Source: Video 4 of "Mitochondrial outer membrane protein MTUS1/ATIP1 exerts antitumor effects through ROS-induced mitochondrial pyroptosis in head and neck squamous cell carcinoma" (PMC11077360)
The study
The authors raise or lower MTUS1/ATIP1 in cultured human HNSCC cells with lentiviruses, and examine where the protein sits, mitochondrial function, cell death and tumour growth.

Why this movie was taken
It shows the control group, the comparison for a matching movie of cells overexpressing MTUS1/ATIP1. The supplement does not name the cell line; the related main figure uses SCC9. Living cells were filmed under normal culture conditions on an automated high-content microscope (Lionheart FX). There is one greyscale panel; no fluorescent marker is stated, and the exact imaging mode is not given. The printed clock runs from 0:00:00 to 24:00:00 (h:min:s). The methods state one image every 10 min, but 181 frames over 24 h would be about 8 min apart, so the interval is uncertain. Scale bar 100 µm.

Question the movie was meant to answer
Over 24 h, how do the shape, size and surface of control cells change, and do any show the form of pyroptosis, a lytic type of cell death?

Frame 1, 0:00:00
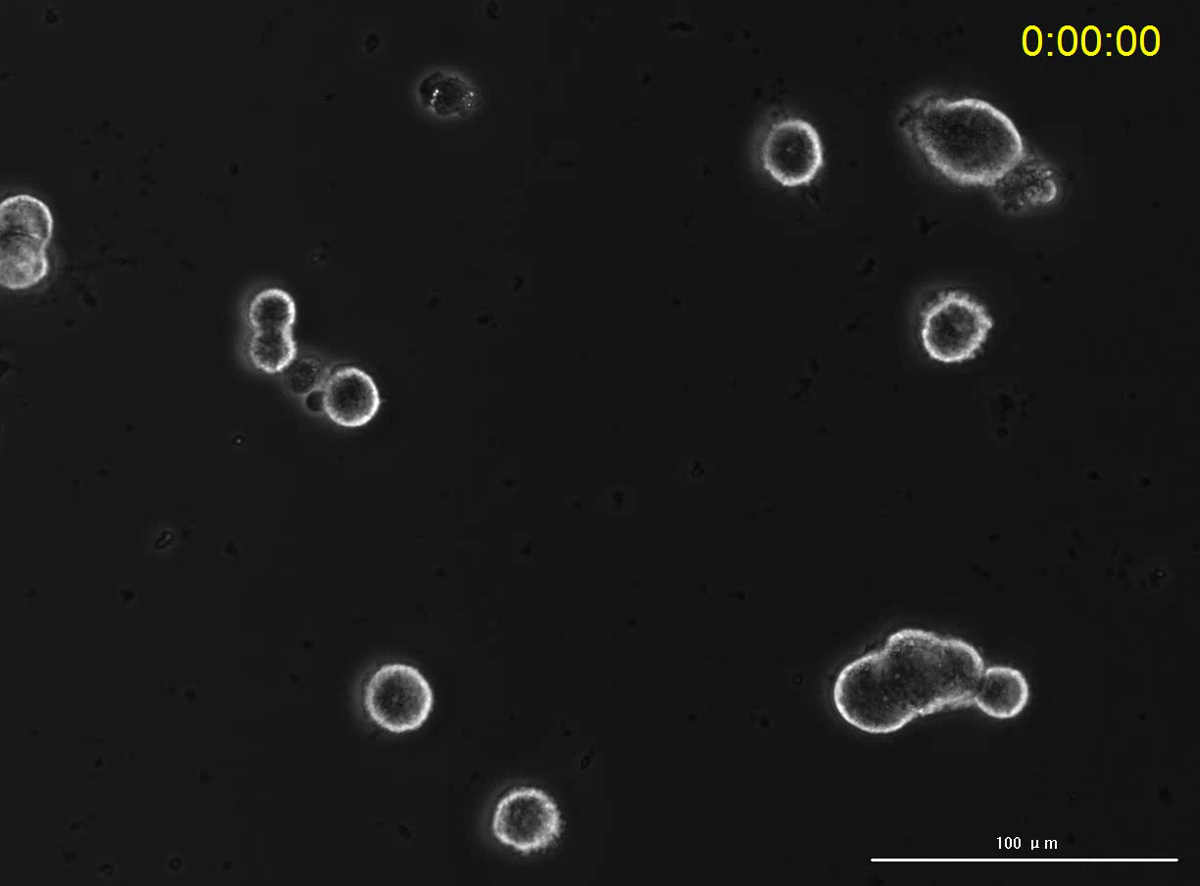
These are human head and neck squamous carcinoma cells, epithelial tumour cells that normally grip the substrate through integrins, flatten by pushing out actin-driven lamellipodia, and hold neighbours through cadherin junctions. As controls, they show what cells do without forced MTUS1/ATIP1, and so how much death occurs anyway. In pyroptosis, known from other work, gasdermin pores make the membrane leaky, the cell stops moving and swells, and lysis can follow later (PMC5682879), whereas apoptotic cells shrink and break into blebs.

At the start nearly every cell is rounded and unspread, with singles just over 20 µm across and no lamella, as expected if they were recently detached and seeded, though the background does not say so. Contrast here is unlabelled and probably phase-like, so a bright rim on a round cell mostly reports its height and curvature, not a membrane protein. Several cells have smooth outlines, one in the close-up carries short knobs, and the round cell beside a pair bears one smooth, dim bubble about 7 µm wide, probably a bleb. Others sit in pairs or a lobed cluster, either aggregated or recently divided, and the large oval body, about 37 µm long, may also be a group. Granular, rimless bodies lie against it, between the pair and its round neighbour, and alone in the open; these are probably dying or dead. Neither roundness nor a bleb alone can be read as pyroptosis; what the cells do next must decide.

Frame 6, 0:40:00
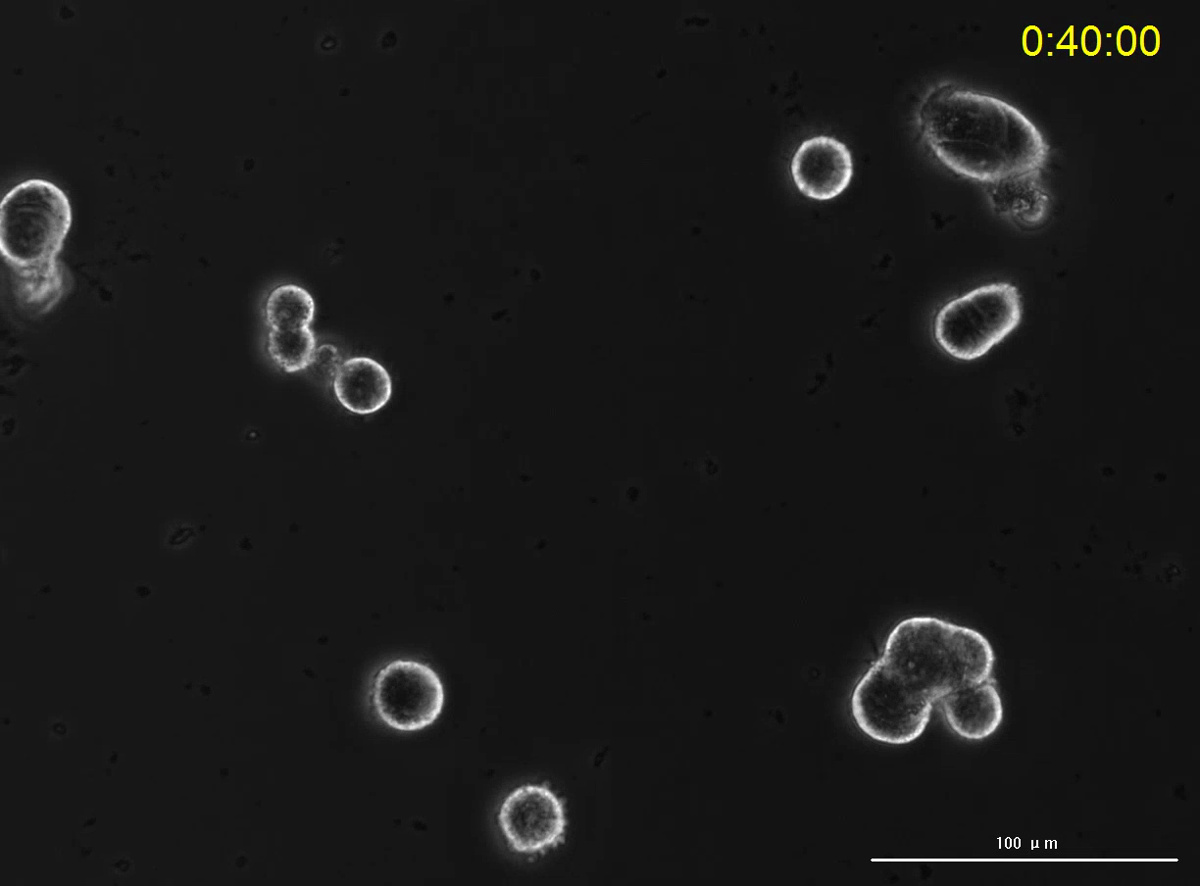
The control cells are mostly alive and remodelling their cortex, and a few begin to change shape while most singles stay round and similar in size. The knobbed body takes in its surface projections and is smooth by about 16 min, then between 24 and 40 min changes from a disc about 22 µm across to a capsule about 33 µm long. Reversible knobs fit blebs or folded spare membrane drawn back by cortical actomyosin, and argue against lysis. The capsule is as wide as the disc was, and a faint boundary crosses it by 40 min. One cell stretching should have thinned, so this is probably a pair, stacked end-on at first, tipping onto its side; late mitosis is less likely because the two ends are too wide for fresh daughters.

The large oval body also shows an internal boundary from about 16 min, so it is probably several cells. The round cell beside the pair extends and withdraws smooth, dim blebs within one or two frames, again without lysing.

The cluster folds and rounds up as its small end cell swings inward, probably because cadherin contacts and cortical tension are compacting it. At the field's edge, the upper partner of a pair enlarges as more of it comes into view, while the lower becomes wispy, either ruffling or degenerating. The lone granular body is gone by 16 min, supporting the view that it was unattached and probably dead. No cell visibly balloons and bursts.

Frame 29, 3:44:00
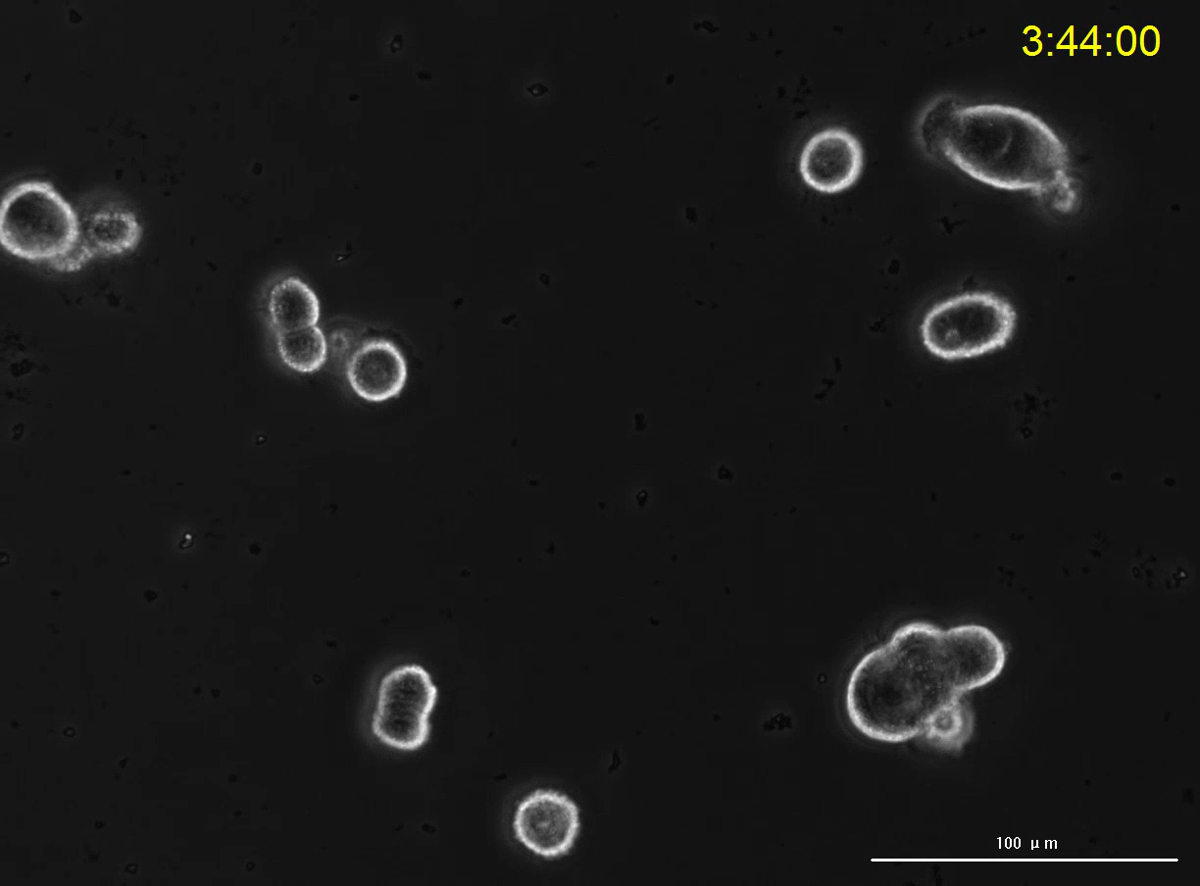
The control culture is still proliferating: the round single cell low in the field is intact at 0:56 and is two cells joined by a bridge at 1:04, leaving two round daughters of about 16 µm from a parent of about 22 µm. After staying as two spheres, they press into a short capsule by about 3:00, probably as new cadherin contacts widen the interface and outweigh cortical tension. The earlier capsule turns and shows a waist repeatedly (1:28, 2:00, 3:20) without separating, which supports two cells held together rather than one spreading cell.

The multicellular cluster rearranges, its small lobe folding into the mass while another lobe emerges. A hazy ring-like body is beside it from about 2:24, either a cell lifting out of focus or a damaged one being expelled. The edge pair's wispy partner is now a compact granular cell, probably stressed or dying, but not burst.

The round cell beside the pair keeps putting out dim, smooth lobes over the substrate and pulling them back until about 3:20; such quick reversal needs an intact cell and fits blebbing or weak exploratory protrusion, not lysis. Cells remain largely unspread, suggesting weak substrate grip. The lowest cell's knobs have mostly receded, and no cell shows sustained ballooning followed by rupture.

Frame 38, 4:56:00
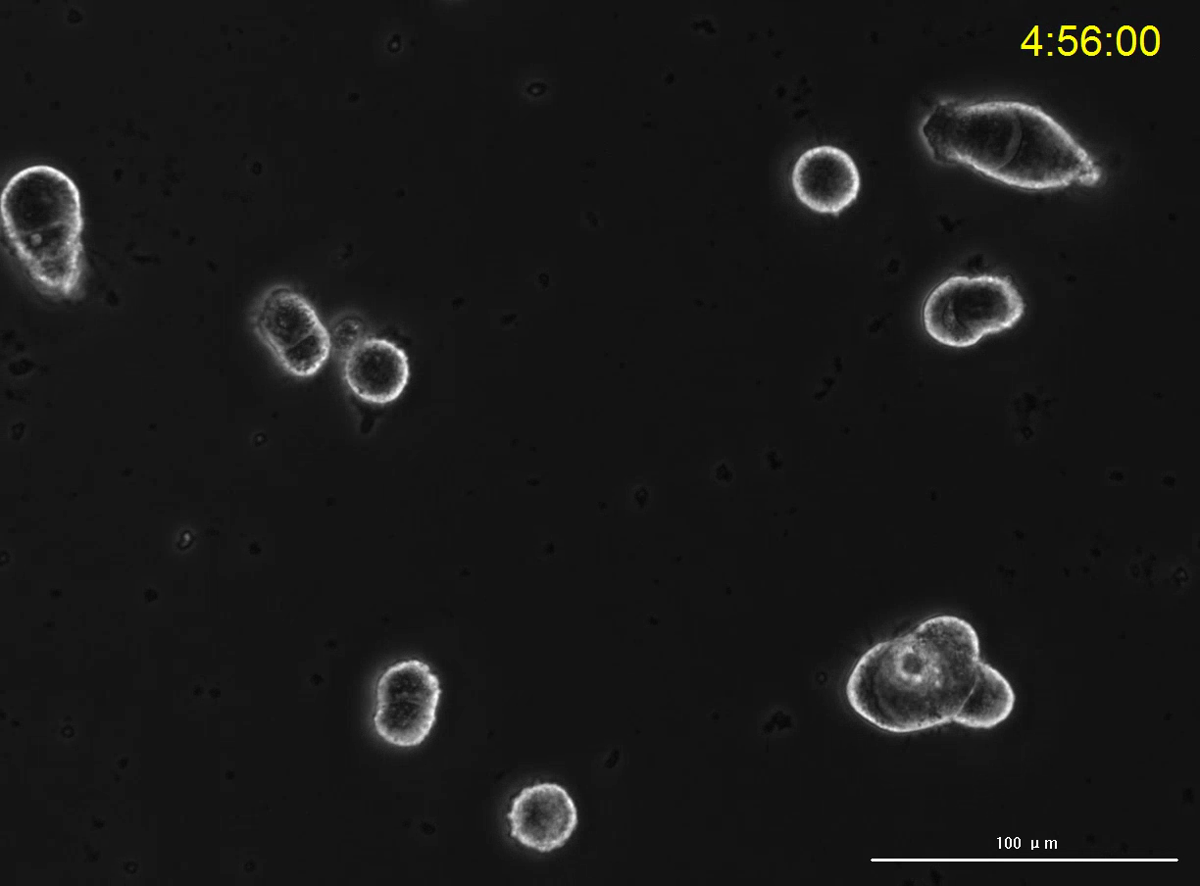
The control cells are consolidating contacts with one another rather than spreading on the substrate, probably as cadherin adhesion outcompetes weak integrin grip. In the pair beside the round single, the waist fills in by 4:00, leaving a capsule crossed by an internal boundary; the daughter doublet stays compact. The bean-shaped doublet again shows a waist and now an internal curved line between its cells. The large oval group keeps a curved boundary across it and draws out into a spindle tapering toward the granular body, which has shrunk to a small knob at its tip, as a dead or shed fragment might.

The cluster turns, its small lobe swinging clockwise around the mass, while the hazy ring-bearing body moves from its edge to overlie the large lobe by 4:48. That weakens expulsion; it could be rolling over the top or being engulfed, which one focal plane cannot separate. At the field's edge, the granular partner swings beneath its neighbour and joins it in a pear shape, so its death is less certain.

Knobs return on the lowest cell without swelling, and no cell balloons and ruptures.

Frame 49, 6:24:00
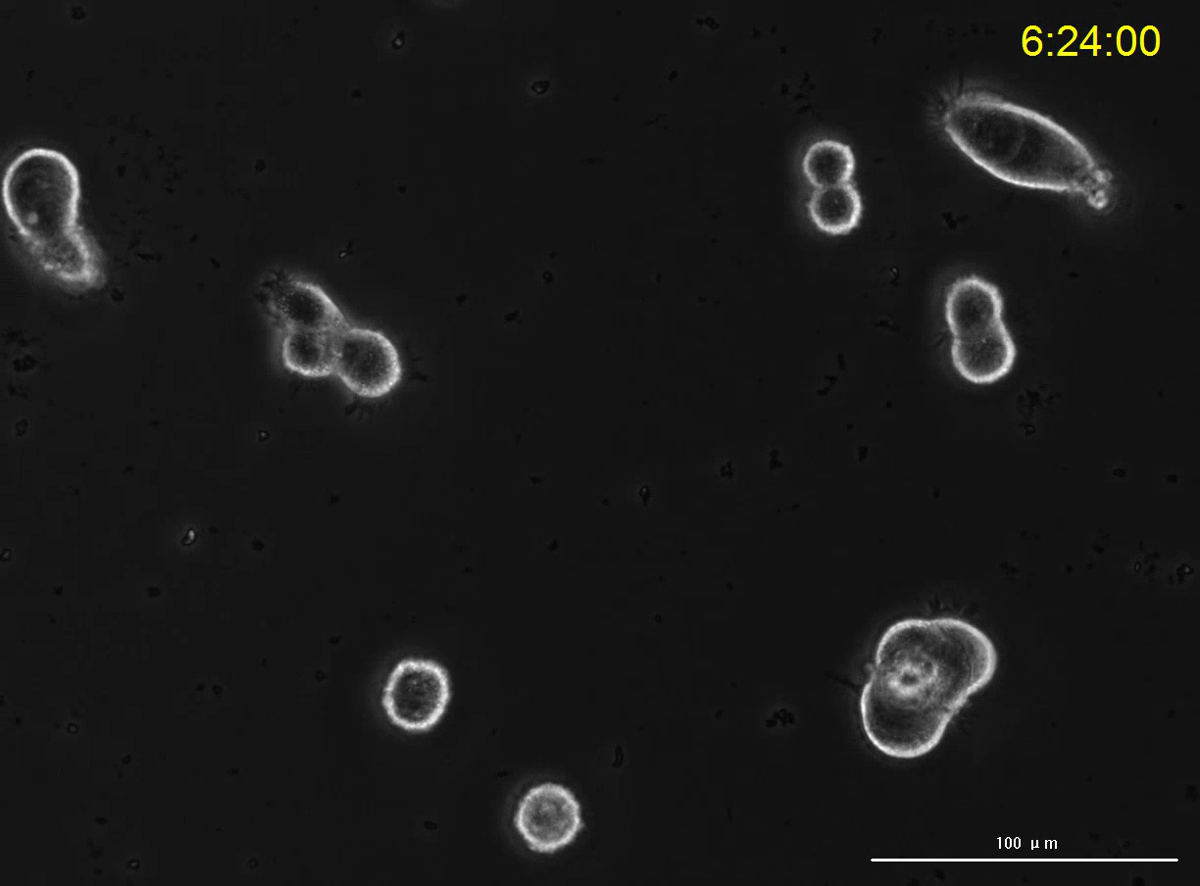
The control cells keep dividing and joining up. The upper round single is intact at 5:52 and is two linked spheres of about 16 µm by 6:08, a second division from a parent of about 22 µm, with furrowing finished within roughly 16 min. Cell–cell contact stays dynamic: the bean-shaped doublet narrows into a dumbbell by 5:28 and then rotates, as if contact loosens and cortical tension rounds each partner.

The earlier daughter doublet does the reverse, becoming nearly one sphere of about 22 µm with no visible boundary. It may have tilted end-on or compacted; re-fusion after incomplete cytokinesis is possible but unproven. The chain's capsule meets the neighbouring round cell and forms a compact trio, while the cluster draws in its small lobe, the ring-bearing body still over it.

Fine spikes at the cluster, trio and spindle-shaped group are probably filopodia or retraction fibres. The edge pair's waist deepens, with the granular partner still intact. No cell balloons and ruptures.

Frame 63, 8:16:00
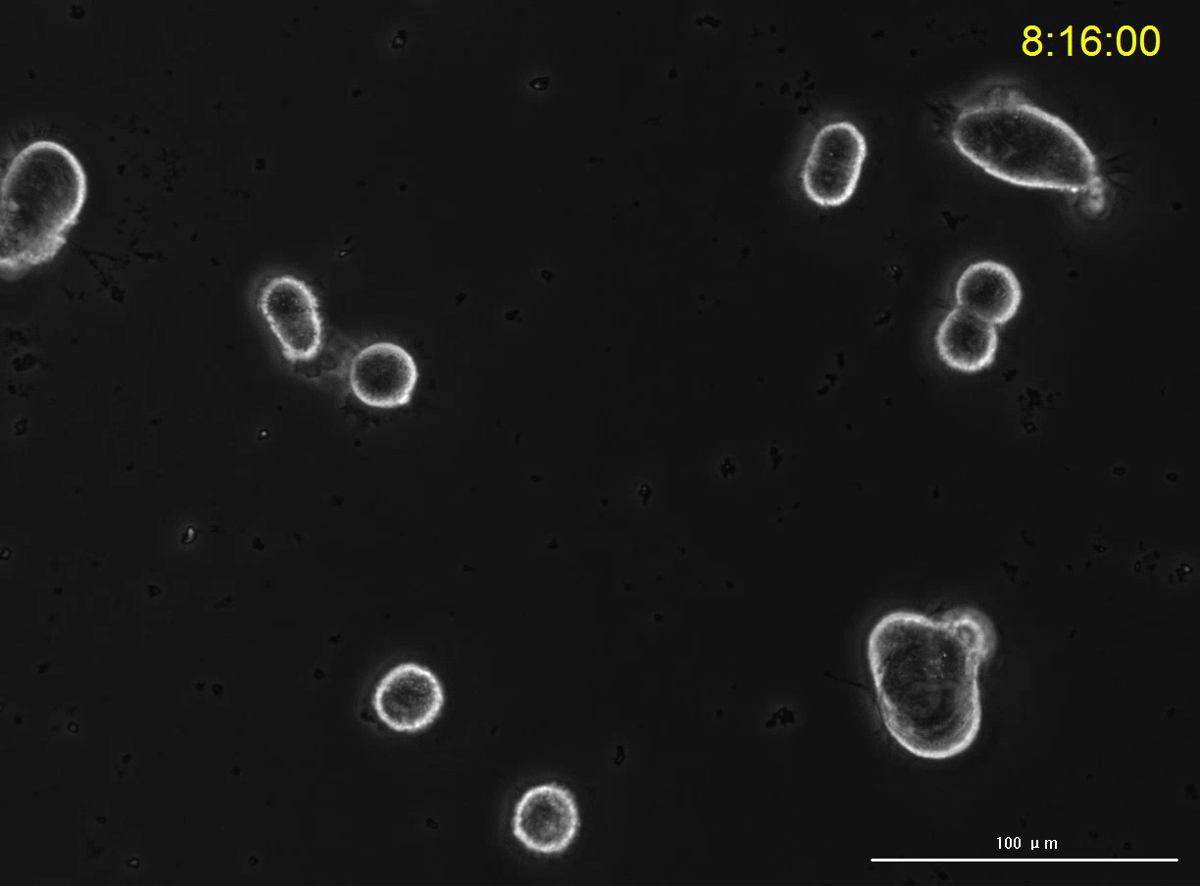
The control culture is still dividing, and cell contact is reversible. In the spindle-shaped group, the blunt-end cell rounds into a smooth dome by 6:56 and holds it to 7:20; at 7:28 it is two round lobes on either side of the tip, and by 7:44 they have settled back into one outline. This is most likely mitotic rounding and division inside the group, with contacts held throughout, and it shows how a dividing cell can briefly mimic a balloon.

Elsewhere, cadherin adhesion probably competes with cortical tension. The newest daughters repeat the first pair's course, pressing from two spheres into a capsule about 28 µm long by 6:48, while the bean-shaped doublet turns and resolves into two spheres of about 20 µm, confirming two cells. In the trio, the round cell parts by 7:04, touches again at 7:36 and parts by 8:16, leaving a wispy link, perhaps retraction fibres.

The cluster's ring-bearing body slides off the large lobe and protrudes from its side by 7:04, favouring rolling over the top rather than engulfment. It resembles a membrane balloon but does not keep enlarging, while the cluster's lobes shift and compact. The first daughters' sphere persists, making a chance end-on view less likely. The edge pair shortens, still intact where visible. No cell ruptures.

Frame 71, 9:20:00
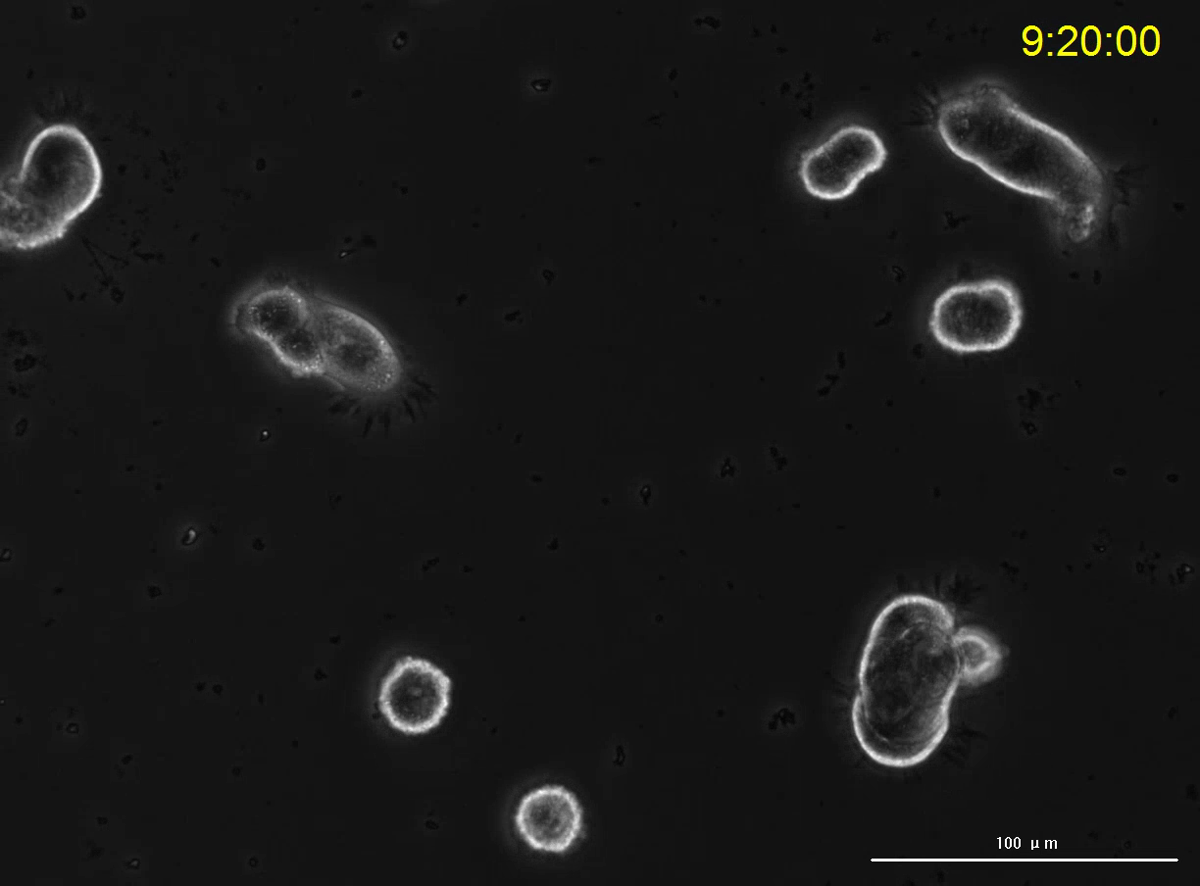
The control culture is still proliferating, and one group now begins to spread. In the doublet below the spindle-shaped group, the upper partner is a single sphere at 8:40 and two smaller ones by 8:48, most likely a further division completed within one frame. The resulting three cells draw together and by 9:20 form one oval about 30 µm long with no visible boundaries, so smooth outlines can hide several cells; this strengthens compaction as the explanation for the first daughters' sphere.

In the trio, the round cell rejoins the doublet, then flattens between 8:56 and 9:20 into a broad oval with radial spikes. Its faded rim fits lost height rather than lysis, since its outline stays intact; the spikes suggest new integrin-based grip, though retraction fibres are possible.

The cluster pushes out a cell-sized lobe as its cells rearrange, with the ring-bearing body still attached and not ballooning. The newest daughters regain a waist. No cell ruptures.

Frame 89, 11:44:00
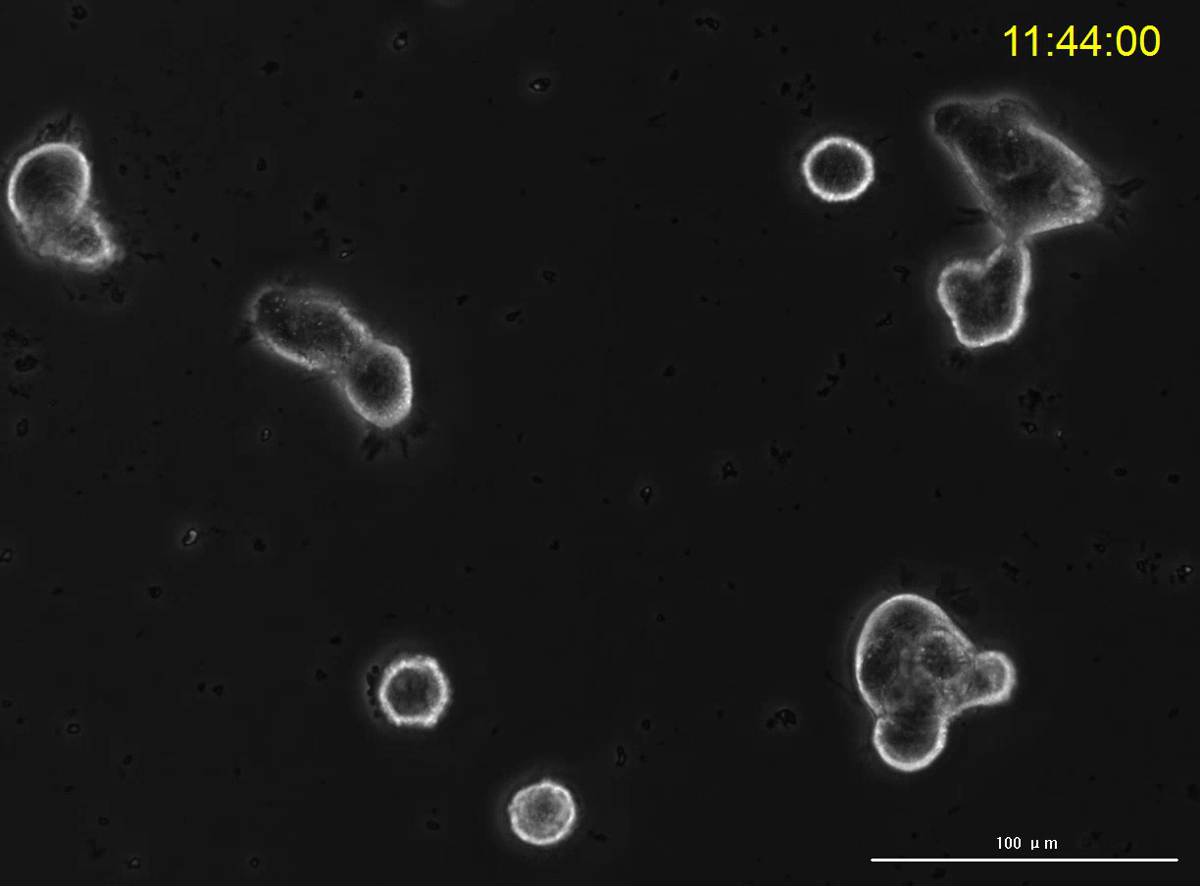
The control groups are both gripping the substrate and recruiting neighbours, but neither is permanent. The spindle-shaped group broadens into a low, faint-rimmed triangle with its outline intact, probably by integrin-supported spreading, and its granular end body is drawn into one corner. The three-cell oval below it shows a boundary by 10:56 and a waist by 11:20. By 11:44 it is heart-shaped and joined to that group by a narrow neck, probably a new cadherin contact.

The trio's flattened cell re-rounds by 10:08, so its spreading was only transient. The newest daughters round into one sphere of about 22 µm by 10:56, repeating the first pair's course and favouring compaction.

In the cluster, the ring-bearing body becomes a bright-edged lobe, nearly blends into the mass at 10:56, then protrudes again, which argues against a lytic balloon. A round profile inside the large lobe at 11:44 could be an overlapping or engulfed cell. The edge pair's granular partner swings around, still intact. No cell ruptures.

